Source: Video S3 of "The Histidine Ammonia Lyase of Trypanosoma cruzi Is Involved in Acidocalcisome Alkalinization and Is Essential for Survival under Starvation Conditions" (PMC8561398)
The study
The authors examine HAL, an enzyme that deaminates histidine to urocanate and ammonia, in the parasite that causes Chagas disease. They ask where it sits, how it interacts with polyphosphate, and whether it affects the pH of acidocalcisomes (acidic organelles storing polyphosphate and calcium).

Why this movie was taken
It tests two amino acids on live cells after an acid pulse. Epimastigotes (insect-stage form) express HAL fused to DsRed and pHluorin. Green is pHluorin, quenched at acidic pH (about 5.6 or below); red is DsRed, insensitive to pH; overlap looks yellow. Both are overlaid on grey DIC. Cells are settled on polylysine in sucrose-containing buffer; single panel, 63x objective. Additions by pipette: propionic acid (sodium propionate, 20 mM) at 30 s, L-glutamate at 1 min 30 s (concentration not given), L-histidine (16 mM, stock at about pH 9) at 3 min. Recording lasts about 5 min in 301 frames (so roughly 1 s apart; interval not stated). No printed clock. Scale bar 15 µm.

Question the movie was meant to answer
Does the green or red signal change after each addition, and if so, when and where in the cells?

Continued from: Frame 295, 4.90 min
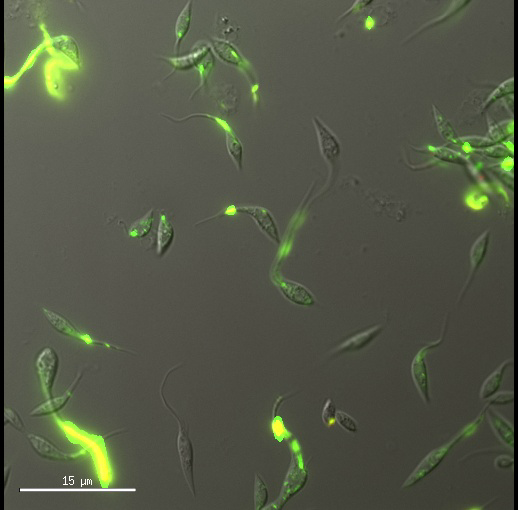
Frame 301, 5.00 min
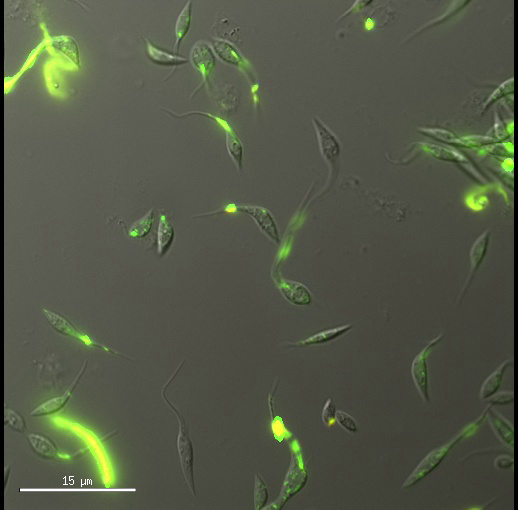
Rupture now takes the cell above the lower-left bright extension, the one whose posterior had rounded by 4.90 min, so swelling before lysis is borne out here. Its body is intact at 4.93 min and a cloud of granules by 4.95 min. pHluorin briefly marks some of these granules, then fades within about a second, probably as loosely held HAL disperses.

The extension behaves differently: cut off from the body, it relaxes into a smooth arc and keeps most of its pHluorin and DsRed, though its edges look slightly dimmer. HAL there is probably sealed by membrane or packed in an assembly, so not all of it is freely soluble.

The crescent-shaped cell swings away from the upper cluster and exposes a swollen neighbour, round but intact. The central pair's lower cell is also rounder. Stationary survivors hold their raised pHluorin, the small paired bodies stay richer in pHluorin than DsRed, and flagella still beat. The recording therefore ends with HAL's surroundings more alkaline than after the fast histidine step, through a slow rise over more than a minute that HAL-made ammonia could explain but that cannot be separated from the alkaline stock.

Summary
HAL splits histidine into urocanate and ammonia. Its pHluorin-DsRed tag reports pH where the protein sits: pHluorin dims in acid, while DsRed persists. At the start, pHluorin was lit in most labelled cells, mainly in anterior extensions, flagella and compact deposits. Nothing changed at propionate's scheduled time (0.50 min). At 1.55-1.57 min pHluorin fell to about 13-33% across cells, and by about 1.7 min many flagella nearly stopped, probably because acid inhibits dynein. pHluorin regained only a little, rose by about half after a second disturbance at 2.48 min, then sank back slightly. At 3.25 min, about 15 s after scheduled histidine, it rose 2- to 3-fold within 3 s, past its level before the acid in most cells, and beating resumed. It then climbed more slowly for over a minute with DsRed level. Efflux of propionic acid drawn out by the alkaline stock would explain the fast step; HAL-made ammonia may contribute, especially to the slow one. From 4.22 min cells ruptured one by one, some after rounding.

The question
Partly. pHluorin fell at 1.55 min, rose partly and briefly from 2.50 min, and rose strongly and lastingly from 3.25 min. The changes were clearest in anterior extensions, flagella and deposits, with fainter puncta in some cell bodies. DsRed mostly persisted; its brief losses and blurring at 1.53-1.55 and 3.27 min coincide with disturbed captures, and it fades slowly, as in bleaching. The stated times fit poorly. Three disturbances (1.53, 2.48 and 3.25 min) match three additions, and the first response has the speed and depth of propionate in the companion recording. The likeliest order is therefore propionate, glutamate and histidine at about those times: acid quenches, glutamate gives little lasting recovery, histidine gives full recovery. The frames do not record what was pipetted. The alkaline histidine stock, saturation and the lack of an organelle marker mean neither HAL activity nor acidocalcisome pH is resolved.

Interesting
First, rupture spreads late and cell by cell (4.22-5.00 min), preceded in some cells by rounding or swelling. Alkaline stress with osmotic failure is plausible, with moderate confidence: in the companion recording with NH4Cl first, most cells burst within about 10-15 s, whereas cells given propionate then histidine stayed intact. Light damage or the combined solutes remain alternatives. Unilluminated fields, single additions and osmotically and pH-matched buffers, with a membrane-integrity dye, would separate these.

Second, HAL behaves as if in two pools. Diffuse reporter disappears on rupture, yet the lower-left bright extension keeps most of its signal after its cell body disintegrates (5.00 min). It may be membrane-sealed or hold packed, overexpressed protein; I am fairly sure of the retention, unsure of the cause. Detergent permeabilisation, photobleaching recovery and endogenous tagging would test it.

Third, pHluorin ends above its starting level: by 4.2 min about 1.3-fold in the string of deposits, 1.7-fold in the central pair's lower extension and nearly 4-fold in the small paired bodies, whose spot turns from DsRed-rich to pHluorin-rich. Bleaching of DsRed cannot raise pHluorin itself, and level DsRed argues against focus, so I am fairly confident of alkalinisation beyond the start. HAL works best at pH 8-10 (PMC12203737), so it could be active under these conditions. Calibrated ratios, a pH-matched buffer without histidine and a catalytically dead HAL would decide whether it is the cause.

